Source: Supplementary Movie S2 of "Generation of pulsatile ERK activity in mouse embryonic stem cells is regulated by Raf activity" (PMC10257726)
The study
The authors made mouse embryonic stem cell lines (EKAREV-NLS-EB5) that stably express a nuclear FRET biosensor for ERK kinase activity, and use live imaging and drugs acting on the ERK pathway to study ERK activity in single cells.

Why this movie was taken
It tests the biosensor signal with a drug. An undifferentiated colony in maintenance medium (serum + LIF, normally with blasticidin S to remove differentiating cells) is filmed by confocal microscopy; the MEK inhibitor PD0325901 (1 µM) is added between time points 40 and 41 (120-123 min). MEK is the kinase directly upstream of ERK. Single panel: each coloured oval is a nucleus, shown as the FRET(YFP)/CFP ratio, a proxy for ERK activity. No colour key is given; presumably blue is low and red is high. CFP and YFP signals drop in dividing cells, so their ratio is unreliable. One frame every 3 min; printed clock 0 h 0 m to 5 h 0 m. No scale bar.

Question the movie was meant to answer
How does the ERK activity signal in individual nuclei behave over time before and after the MEK inhibitor is added?

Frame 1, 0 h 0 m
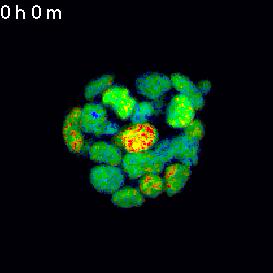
These mouse embryonic stem cells form a compact, undifferentiated colony, with about twenty nuclei in this optical plane. Each nucleus carries EKAREV, whose substrate segment is phosphorylated by active ERK. The phosphorylated segment binds a domain within the same molecule, bringing CFP and YFP together and raising FRET; phosphatases reverse this, so the ratio reports the balance between ERK and phosphatase activity in the nucleus. From other work, FGF4 made by the cells themselves, along with serum factors, drives Ras, Raf, MEK and then ERK, which favours exit from pluripotency, while LIF supports self-renewal through STAT3. Blocking MEK with PD0325901 at about two hours will test how much of the signal depends on this cascade.

Before the drug, the cells already differ in ERK activity. One nucleus near the colony centre has by far the highest ratio, a few at the margin are partly raised, and most are low to intermediate. Because strongly differing cells are close neighbours in shared medium, the variation probably arises within cells, through receptor levels, feedback or cell-cycle stage, or from very local ligand. One frame cannot separate transient pulses from stable differences, and a dividing cell's ratio would be unreliable. Fine speckling within nuclei is probably ratio noise, not local ERK activity.

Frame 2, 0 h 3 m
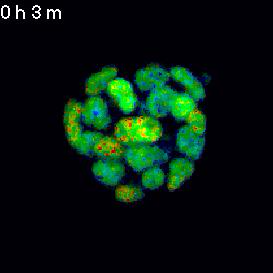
ERK activity in single nuclei may be changing within minutes, well before any drug is added. The central nucleus that had the highest ratio has fallen to an intermediate, patchy level, while the cell just beside it, toward the left margin, has risen. At the lower edge, one partly raised nucleus has dropped and its neighbour has risen slightly. With no colony-wide trend, a change in the shared medium is an unlikely cause. More likely, phosphatases are removing phosphate from ERK and the sensor in some cells while others activate the pathway. Pulses lasting minutes are known from other work in these cells.

Other nuclei hold their level, including the two moderately active ones above and to the right of the centre, so some differences persist for at least three minutes. The colony has shifted and several nuclear outlines differ, including a longer central one, so a changed optical plane or overlapping nuclei could explain part of this. Two time points cannot establish pulses.

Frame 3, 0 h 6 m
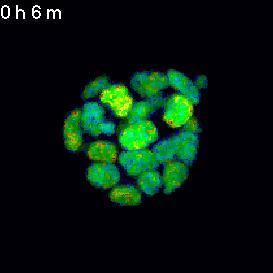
ERK signalling still varies from cell to cell, with no shared rise or fall across the colony. The central cell continues down from its high starting ratio, losing most of its patchy high signal, as expected if phosphatases are outpacing ERK on the sensor. The cell above it, toward the upper left margin, has risen modestly, so neighbours in the same medium are moving in opposite directions. This favours control within each cell, such as ERK feedback onto Raf or receptors, or very local FGF4, though neither is visible here.

The cell below and left of centre, which seemed to rise at 3 min, has partly fallen back. That could be a brief pulse, but its dim signal makes the ratio noisy, so the earlier rise is weak evidence. The central nucleus is compact again, suggesting that its elongation reflected overlap or a shifted optical plane. High spots at the right-hand nucleus's rim are probably movement between CFP and YFP acquisition, not localised ERK activity.

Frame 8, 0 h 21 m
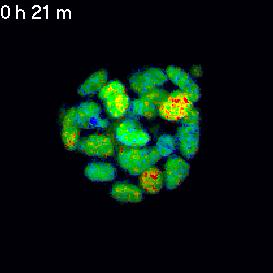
ERK activity in the right-hand cell appears to climb over about ten minutes, while the central cell finishes its decline and then stays low, so neighbours without drug follow separate time courses. The right-hand nucleus stays moderate until about 12 min, then rises step by step to the highest ratio among the larger nuclei at 21 min. The rise spans most of the nucleus, which stays bright, so noise is an unlikely explanation. Ras-Raf-MEK input is probably outpacing phosphatases there, but a cell approaching division could show the same climb through CDK1, so ERK need not be the only kinase involved. The central cell reaches its low point by about 15 min and is flat to 21 min, as expected once phosphatases have cleared the sensor.

The cell above the centre, with a bright and therefore reliable nucleus, rises at 18 min and is nearly back by 21 min, a probable brief pulse. The small round nucleus near the lower edge is low through 18 min, then abruptly high at 21 min. This could be the start of a pulse, but the nucleus is dim and this is one time point. The dim nucleus left of centre likewise flared at 12 min and was back by 15 min. Most other cells show no sustained change.

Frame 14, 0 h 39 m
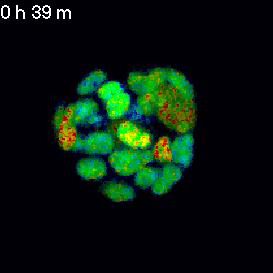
Individual cells are now showing clear ERK activity pulses without drug. The bright central nucleus stays at a low-to-intermediate ratio through 27 min, begins rising at 30, is high at 33 and 36, and is already falling at 39. A fast rise and return suit a burst of Ras-Raf-MEK input ended by phosphatases, perhaps with feedback; in other work, most mouse embryonic stem cells in serum and LIF pulse like this, and hardly any do under a MEK inhibitor (PMC8918804). The small lower-edge cell stayed high at 24 min and dropped by 27, supporting a brief pulse there too. The cell right of centre has just risen, and the left-margin cell fluctuates at a raised level.

The right-hand cell differs: from 30 min its compact nuclear signal becomes dim and spreads over a larger area, probably because the nuclear envelope broke down at mitotic entry. CDK1 also phosphorylates EKAREV-type sensors in G2 and mitosis (PMC12616953), so its earlier climb may not be ERK alone. Its present speckled ratio is unreliable.

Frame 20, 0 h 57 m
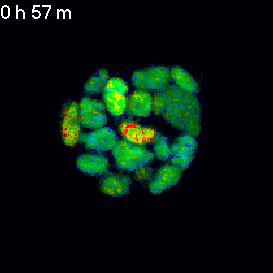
ERK in the central cell fires a second pulse about 15 minutes after the first, so the pathway there can shut off and soon switch on again without drug. Its ratio is low at 42 and 45 min, jumps within one three-minute step to a high peak, holds through 54, and is falling at 57. The abrupt rise suggests rapid activation through Raf and MEK, and the plateau probably means input briefly matches phosphatases. Two pulses do not establish a rhythm.

Other cells fire around the same time but briefly. The cell just above the lower-left cell flares at 45 min and is mostly back by 48; the lower-left cell fires at 48 min, alongside the central cell, and has returned to baseline by 54; the cell right of centre had already subsided by 45. Such differing onsets and durations still argue against a shared trigger, although a signal passing between the two left-hand neighbours is possible. The left-margin cell keeps fluctuating at a raised level.

The presumed mitotic cell on the right loses its high ratio between 51 and 57 min but remains dim and spread, with no daughter nuclei visible. Falling CDK1 activity could contribute, but its ratio remains unreliable.

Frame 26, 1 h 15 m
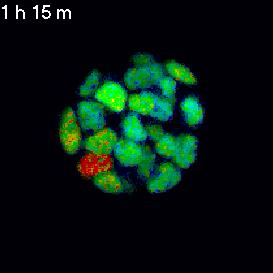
The right-hand cell has probably completed mitosis: its signal becomes very dim and low by 1 h 3 to 1 h 6 m, then gathers into a compact nucleus at the right margin from 1 h 9 m and brightens. This fits a rebuilt nuclear envelope re-importing the NLS-tagged sensor. A dim patch toward the centre also condenses, probably the sister nucleus, though separation is not clearly seen. Both end low, consistent with lost CDK1 activity and little ERK activity, but the ratio was unreliable while dim.

The central cell's second pulse decays over about 15 minutes, much slower than its onset, as expected if sensor dephosphorylation outlasts the input.

The lower-left cell rises modestly at 1 h 12 m and is the colony's highest at 1 h 15 m. The cell just above it flared at 1 h 3 m, subsided and is again partly raised. Very local ligand could link them, but most neighbours stay low. The lower-left signal is dim and ragged, so ERK activation and mitotic entry both remain possible.

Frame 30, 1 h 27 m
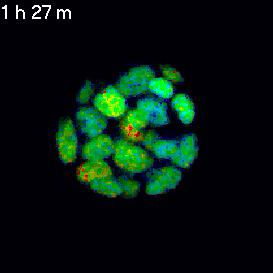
ERK activity in the lower-left cell now looks like a true pulse. Its ratio peaks at 1 h 15 m, falls step by step to its neighbours' level by 1 h 24 m, then partly rises again at one edge. Its nucleus stays compact throughout, which argues against the mitotic entry I left open. Phosphatases probably caught up with ERK within about nine minutes.

At the colony centre, the nucleus that probably pulsed earlier dims at a low ratio until 1 h 21 m, then turns patchily high at 1 h 24 and 1 h 27 m. This may be a third pulse, but with so little sensor signal, a shifted plane, an overlapping nucleus or mitotic entry could also produce it.

The two presumed sisters, at the right margin and just above it, are now distinct, bright nuclei, supporting the division. Both rise modestly by 1 h 24 m, though the upper one falls again at 1 h 27 m, so ERK signalling may be resuming soon after mitosis.

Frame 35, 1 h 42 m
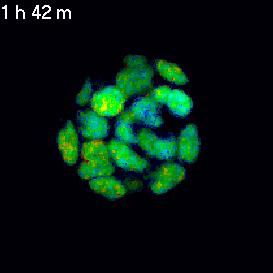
ERK pulses keep firing in individual cells without drug, and one now appears in a presumed new daughter cell. The right-margin sister is modestly raised at 1 h 30 m, reaches a high ratio at 1 h 33 m and returns low by 1 h 42 m. Its compact, strongly labelled nucleus makes this a convincing pulse, so the ERK pathway probably works again about 25 minutes after the nucleus re-formed. Its sister rises only slightly in this interval, so shared inheritance does not force them to fire together.

The lower-left cell pulses again, peaking at 1 h 30 m, about 15 minutes after its previous peak, and subsides by 1 h 39 m. The cell just above it peaks about three minutes later. Very local ligand passing between them could do this, but near 0 h 48 m the order was the reverse, and at 1 h 3 m the upper cell fired alone. Coincidence between two frequently pulsing cells therefore remains just as plausible.

The central nucleus loses its patchy high signal by 1 h 33 m and stays compact, which argues against mitotic entry; with the signal confined to one dim edge, a third pulse remains doubtful.

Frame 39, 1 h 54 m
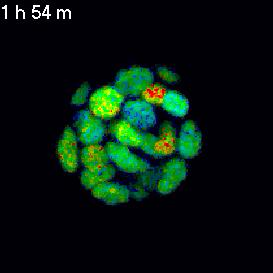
Separate ERK pulses keep firing without drug, and the second presumed daughter now probably has one too. The cell just above the lower-left cell pulses at 1 h 45 m. The central nucleus is low to intermediate through 1 h 48 m, high across most of its area at 1 h 51 m, and already falling at 1 h 54 m; it stays compact, so this is a convincing brief pulse and not mitotic entry. The upper presumed daughter, lying against its brighter sister, starts rising at 1 h 51 m and is among the highest in the colony at 1 h 54 m. Its nucleus keeps its place beside the sister from one time point to the next, although it dims at 1 h 51 m, so a neighbour passing through the plane cannot be fully excluded. The two sisters thus probably pulsed about 20 minutes apart, roughly 25 and 45 minutes after their nuclei re-formed, so both regained a working pathway but not in step.

The cell right of centre jumps only at 1 h 54 m, so its pulse is provisional. The nucleus lying among these cells stays low, and so does the right-hand sister. A ligand burst alone would therefore have to meet unequal responsiveness, perhaps from receptor levels or feedback; coincidence is also possible. The round cell toward the upper left holds a moderately raised ratio and edges up after 1 h 48 m, through steadier MEK input or perhaps CDK1 if it is nearing division.

With MEK inhibition minutes away, natural pulse decay could resemble a drug effect.

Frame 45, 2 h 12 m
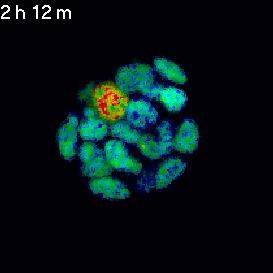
MEK inhibition now shuts down ERK signalling across nearly the whole colony. Separate pulses continue until the drug arrives: the left-of-centre cell peaks at 1 h 57 m, and the cell right of centre stays high then, confirming its pulse. Both are falling by 2 h 0 m, so their decay began without drug. At 2 h 3 m, just after PD0325901, nuclei drop together, including many that were not pulsing. About two-thirds of the typical fall is complete in this first time point, and the nuclei settle lower by about 2 h 9 m with no new pulses. Natural pulse decay cannot explain this shared fall. Even the resting signal must have depended partly on MEK, with phosphatases clearing active ERK and the sensor within minutes.

The round upper-left cell instead climbs to the colony's highest ratio, arguing against a general sensor or imaging failure. Its climb was already under way by 1 h 57 m, before the drug, and continues with MEK blocked, so ordinary MEK-driven ERK activity is an unlikely cause. CDK1 phosphorylating the sensor before mitosis is more likely, as suspected for the earlier dividing cell, but its nucleus is still compact; dimming and spreading would support this.

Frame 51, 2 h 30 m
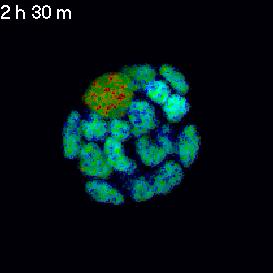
MEK inhibition keeps ERK signalling quiet: for the next 18 minutes no cell shows a convincing pulse, and the nuclei outside the upper left stay near the same low ratio, with only small flickers. Before the drug, this colony rarely went that long without a cell firing, so the pulses, and not just the resting signal, probably need MEK. The remaining low ratio need not be ERK activity, since the sensor has some FRET even when unphosphorylated.

The upper-left cell now shows the predicted mitotic entry. Between 2 h 12 m and 2 h 15 m its compact signal abruptly dims and spreads, then stays enlarged, as expected when the nuclear envelope breaks down and the sensor fills the cell. Its climb despite the inhibitor therefore fits CDK1 phosphorylating the sensor, and makes the same explanation likelier for the earlier right-hand cell's pre-mitotic rise. Its ratio eases somewhat but is unreliable now, and no daughters are visible yet.

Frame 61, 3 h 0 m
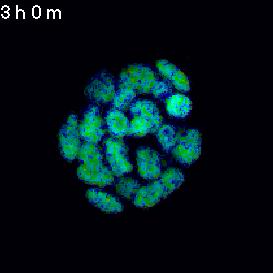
The upper-left cell is probably leaving mitosis while MEK remains inhibited. Its ratio eases from 2 h 36 m, reaches an intermediate level by 2 h 45 m and is low by 2 h 51 m, when its spread signal becomes very dim. By 3 h 0 m a small, dim nucleus has gathered at the upper left, as expected if a daughter is rebuilding its envelope and re-importing the sensor. A second small patch just inward could be its sister, but I cannot see a clear separation. The earlier right-hand cell followed a similar sequence over roughly the same time without drug. A ratio that rises before mitosis and falls near its end, both under inhibitor, fits CDK1 activity better than ERK, although the ratio itself is unreliable here.

The other cells still show no convincing ERK pulse nearly an hour after PD0325901. Their typical ratio is no higher than at 2 h 30 m and, if anything, marginally lower, so there is no recovery and the pathway may still be losing its last MEK-dependent signal. Even the presumed new daughter starts low.

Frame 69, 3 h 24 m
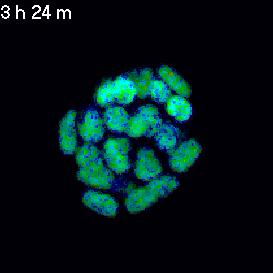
The upper-left cell has now very probably completed mitosis under MEK inhibition. By 3 h 9 m its dim outer patch has become a small, compact nucleus, separated by a clear gap from a brighter one just inward, which supports the sister I could not resolve at 3 h 0 m. Both gain signal while their ratio stays low, as expected if new envelopes let the daughters re-import the sensor and concentrate it in small nuclei. By 3 h 21 m they lie against each other.

With their signal restored, the daughters' low ratio is more trustworthy. The presumed daughters born before the drug had risen modestly about 15 minutes after their nuclei re-formed, and one pulsed by about 25 minutes. These show no such rise, which fits blocked MEK, though more time is needed for a fair comparison.

The other cells show no convincing pulse or recovery almost 85 minutes after PD0325901, so the inhibition appears sustained.

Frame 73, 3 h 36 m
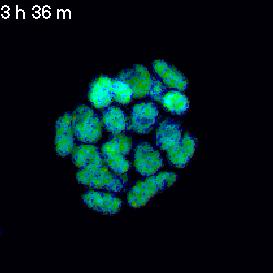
MEK inhibition still holds ERK signalling down about 95 minutes after PD0325901. Across these 12 minutes no nucleus shows a sustained rise; isolated high specks come and go as ratio noise. With the drug still present, active MEK probably stays too scarce to restart the pulses, although any signal from FGF4 or serum itself is not visible here.

The two presumed daughters now give a fairer test. Both keep strong sensor signal and a low ratio about 27 minutes after they became distinct, past the point at which the first presumed pre-drug daughter pulsed. This supports the idea that ERK reactivation after mitosis needs MEK, but the other pre-drug daughter probably did not pulse until about 45 minutes, so two quiet daughters at this age are not proof.

The daughters' outlines become easier to tell apart, with the outer nucleus appearing larger and the inner one smaller. Movement through the optical plane probably contributes, so this is not clear evidence of nuclear growth.

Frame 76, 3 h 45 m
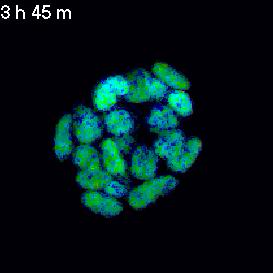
ERK signalling stays suppressed about 105 minutes after PD0325901. No nucleus begins a pulse, and the small ratio differences between cells do not build from one time point to the next. The two presumed daughters also remain low about 36 minutes after they became distinct, which adds a little to the case that MEK is needed for reactivation after mitosis.

The cells keep moving while the pathway is quiet. The inner daughter slides around the upper side of its sister, and nuclei near the colony centre separate, leaving a gap without nuclear sensor. That gap is probably unlabelled cytoplasm or cells lying outside the optical plane, not a lost cell. Beside the elongated central nucleus, a neighbour fades as a small one comes into view near the lower edge; both probably reflect movement through the plane. ERK pulses are therefore evidently not required for this short-term rearrangement, although its speed with and without drug cannot be compared here.

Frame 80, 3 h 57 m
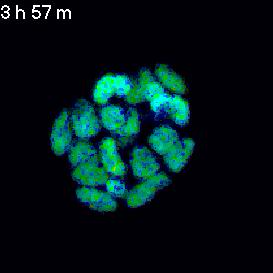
ERK signalling remains suppressed almost two hours after PD0325901, with active MEK apparently still too scarce to start a pulse. No nucleus rises across its whole area. The elongated central nucleus keeps a small raised spot at its lower tip at 3 h 54 m and 3 h 57 m, but the rest stays low, so edge noise or overlap is likelier than local ERK activation. The two presumed daughters also stay low about 48 minutes after they became distinct. Both presumed pre-drug daughters had probably pulsed by that age, so their silence is now better evidence that ERK reactivation after mitosis needs MEK, although only two divisions are compared.

The quiet cells continue to rearrange. An inner nucleus near the upper right moves outward from 3 h 48 m and comes to lie against or over its marginal neighbour. The bright band they form by 3 h 57 m, still at a low ratio, probably reflects overlapping sensor signal, not rising ERK activity. Their departure widens the central gap, while another nucleus gradually appears at its left edge beside the round inner one. This supports my suggestion that the gap includes cells outside the optical plane.

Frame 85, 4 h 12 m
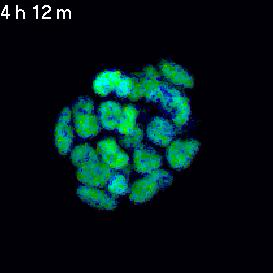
MEK inhibition still suppresses ERK pulses about 130 minutes after PD0325901. The nucleus at the left edge of the central gap shifts slightly higher as its sensor signal strengthens, and the elongated central nucleus is slightly raised too, but neither approaches a pre-drug pulse. They are not alone: the typical ratio across the colony has edged up a little since about 3 h. Such a shared creep is slow and small, so it could be imaging drift as easily as a trace of returning ERK activity. The elongated nucleus's raised lower tip is already gone at 4 h 0 m, supporting edge noise or overlap. The presumed daughters remain low about an hour after becoming distinct.

The cells keep shifting without ERK pulses. At the upper right, the bright band loses intensity as its two nuclei part by 4 h 3 m, supporting overlap, before they again lie close together. The inner one is now dim and speckled, probably from leaving the optical plane, so its ratio is less reliable. Along the gap's left edge, the brightening nucleus and a fainter one below it probably move into the plane, further evidence that the gap hides cells.

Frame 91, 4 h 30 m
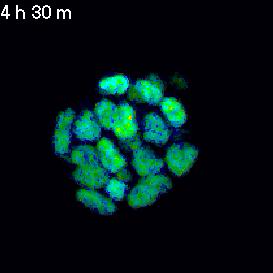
MEK inhibition still holds ERK signalling down nearly two and a half hours after PD0325901, with no nucleus producing a whole-nucleus rise like the pre-drug pulses. The typical ratio across the colony continues to creep upward very slowly, without any cell firing. The nucleus at the left edge of the central gap and the elongated central one stay slightly above most neighbours while sharing this creep. Their offset could reflect a little residual ERK activity, weaker phosphatase activity or a different sensor baseline, and the small hot spot in the former at 4 h 30 m is a single time point at its edge. The upper-right marginal nucleus flickers up at 4 h 21 m in one spot, falls back and is patchily raised again at 4 h 30 m, too briefly to show recovery.

The cells keep rearranging. The dim inner nucleus beside that marginal one disappears by 4 h 27 m, and the outermost upper-right nucleus shrinks and fades, both probably leaving the optical plane. The two presumed daughters merge into one smaller, compact outline, still low, so one probably overlaps the other or has left the plane, and they can no longer be followed separately.

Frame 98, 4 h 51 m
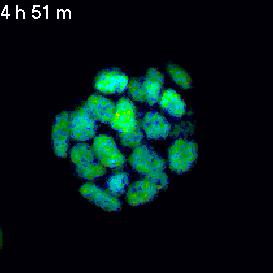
MEK inhibition still holds ERK pulses down about 170 minutes after PD0325901, with no nucleus starting one. The slow upward creep of the ratio continues across the colony, so it is not confined to the nucleus at the left edge of the central gap, which keeps its small offset above most neighbours. That nucleus's hot spot changes position between time points and disappears at some, which fits ratio noise better than local ERK activity. The upper-right marginal nucleus falls back by 4 h 33 m, so its patchy rise was not a recovery.

The quiet cells keep moving. The outermost upper-right nucleus returns from 4 h 45 m, supporting its earlier exit from the optical plane; its raised specks at 4 h 48 m have mostly gone by 4 h 51 m, and its dim signal makes them weak evidence. Right of the gap, a nucleus lengthens and looks two-lobed at 4 h 36 m, but is single and round by 4 h 42 m, suggesting a passing neighbour, not division.

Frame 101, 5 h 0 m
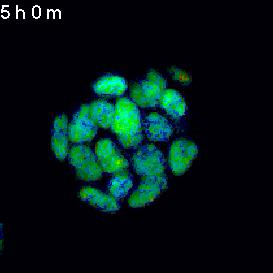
MEK inhibition keeps ERK pulses suppressed to the end of the movie, almost three hours after PD0325901. The resting ratio, however, has crept up across most of the colony since about 3 h, regaining roughly a third of the fall on the displayed scale. This could be slow sensor or imaging drift, or a little returning ERK activity too weak or steady to pulse; the movie cannot separate them. The nucleus with a lasting offset stays slightly above its neighbours, but its hot spot moves and is gone by 4 h 57 m, supporting ratio noise; the elongated central nucleus again shows a spot at its lower end at 5 h 0 m. The outermost upper-right nucleus develops high specks as it dims and shrinks, probably because it is leaving the optical plane again, so its ratio cannot show ERK recovery.

Across the movie, individual cells pulse separately for two hours, then nearly all fall together at drug addition and stop pulsing. This indicates that the pulses and part of the resting signal need MEK. The exception, the upper-left cell's pre-mitotic climb, probably reflects CDK1, so a high ratio near division is not specific to ERK. Without a vehicle control or washout in this movie, slow drift and reversibility remain untested.

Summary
In these mouse embryonic stem cells, MEK activates ERK, which phosphorylates the nuclear sensor, while phosphatases reverse both steps. FGF4 and serum probably supply the input, although the movie does not show them. For the first two hours, cells in shared medium pulse separately: the central cell is high at 0 h 33–36 m and again at about 0 h 48–57 m, the lower-left cell peaks at 0 h 48 m, 1 h 15 m and 1 h 30 m, and others fire between. Most pulses last about 5 to 15 minutes. From 2 h 3 m, just after PD0325901, nearly all nuclei fall together, settle by about 2 h 9 m and show no convincing pulse through 5 h 0 m. From about 3 h the resting ratio creeps up slowly across the colony, regaining roughly a third of the fall on the displayed scale. The upper-left cell, already rising before the drug, climbs further until about 2 h 9–12 m, enters presumed mitosis by 2 h 15 m and leaves two low-ratio daughters by 3 h 9 m. Quiet cells keep rearranging, so that movement does not require ERK pulses.

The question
Before the drug, ERK activity differs between neighbouring nuclei and rises and falls in asynchronous pulses, as 0 h 0 m and 0 h 57 m illustrate. After MEK inhibition, nearly all nuclei drop within minutes to a more uniform low ratio and do not pulse again, as at 2 h 12 m, 3 h 45 m and 5 h 0 m. The main exception is the presumed mitotic upper-left cell at 2 h 12 m. The movie answers the question clearly for this colony. MEK dependence of the pulses and part of the resting signal is well supported: another colony, in the companion Movie S1, shows no such collective drop and keeps pulsing for four and a half hours, and other work found pulses in 64 of 69 such cells in serum and LIF but in 2 of 67 under a MEK inhibitor (PMC8918804). This movie itself has no vehicle control or washout, so the late creep is unexplained; the S1 colony drifts up too, but less. Movement through the optical plane also limits single-cell tracking.

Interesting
The ratio climbs before presumed mitosis with and without inhibitor, and falls near its end. CDK1 is known to phosphorylate EKAREV-type sensors in G2 and mitosis (PMC12616953). I am fairly confident that the inhibited climb is not ordinary MEK-driven ERK activity, and CDK1 is the likeliest cause. A sensor mutated to escape CDK1, a cell-cycle marker and acute CDK1 inhibition could test this.

The lower-left cell and the one above it pulse about three minutes apart near 0 h 48 m and 1 h 30 m, but in opposite orders, and the upper one also fires without it, as at 1 h 3 m. Very local ligand could link them, but coincidence is at least as likely. Three-dimensional tracking, cross-correlation across many colonies and FGF receptor blockade would help.

The two presumed pre-drug daughters probably each pulse, about 25 and 45 minutes after their nuclei re-form; both drug-treated daughters stay low past that age. ERK may restart soon after mitosis through MEK, with sisters out of step. Confidence is moderate at best, with only two divisions. Tracking many sister pairs with vehicle or PD0325901 would test it.

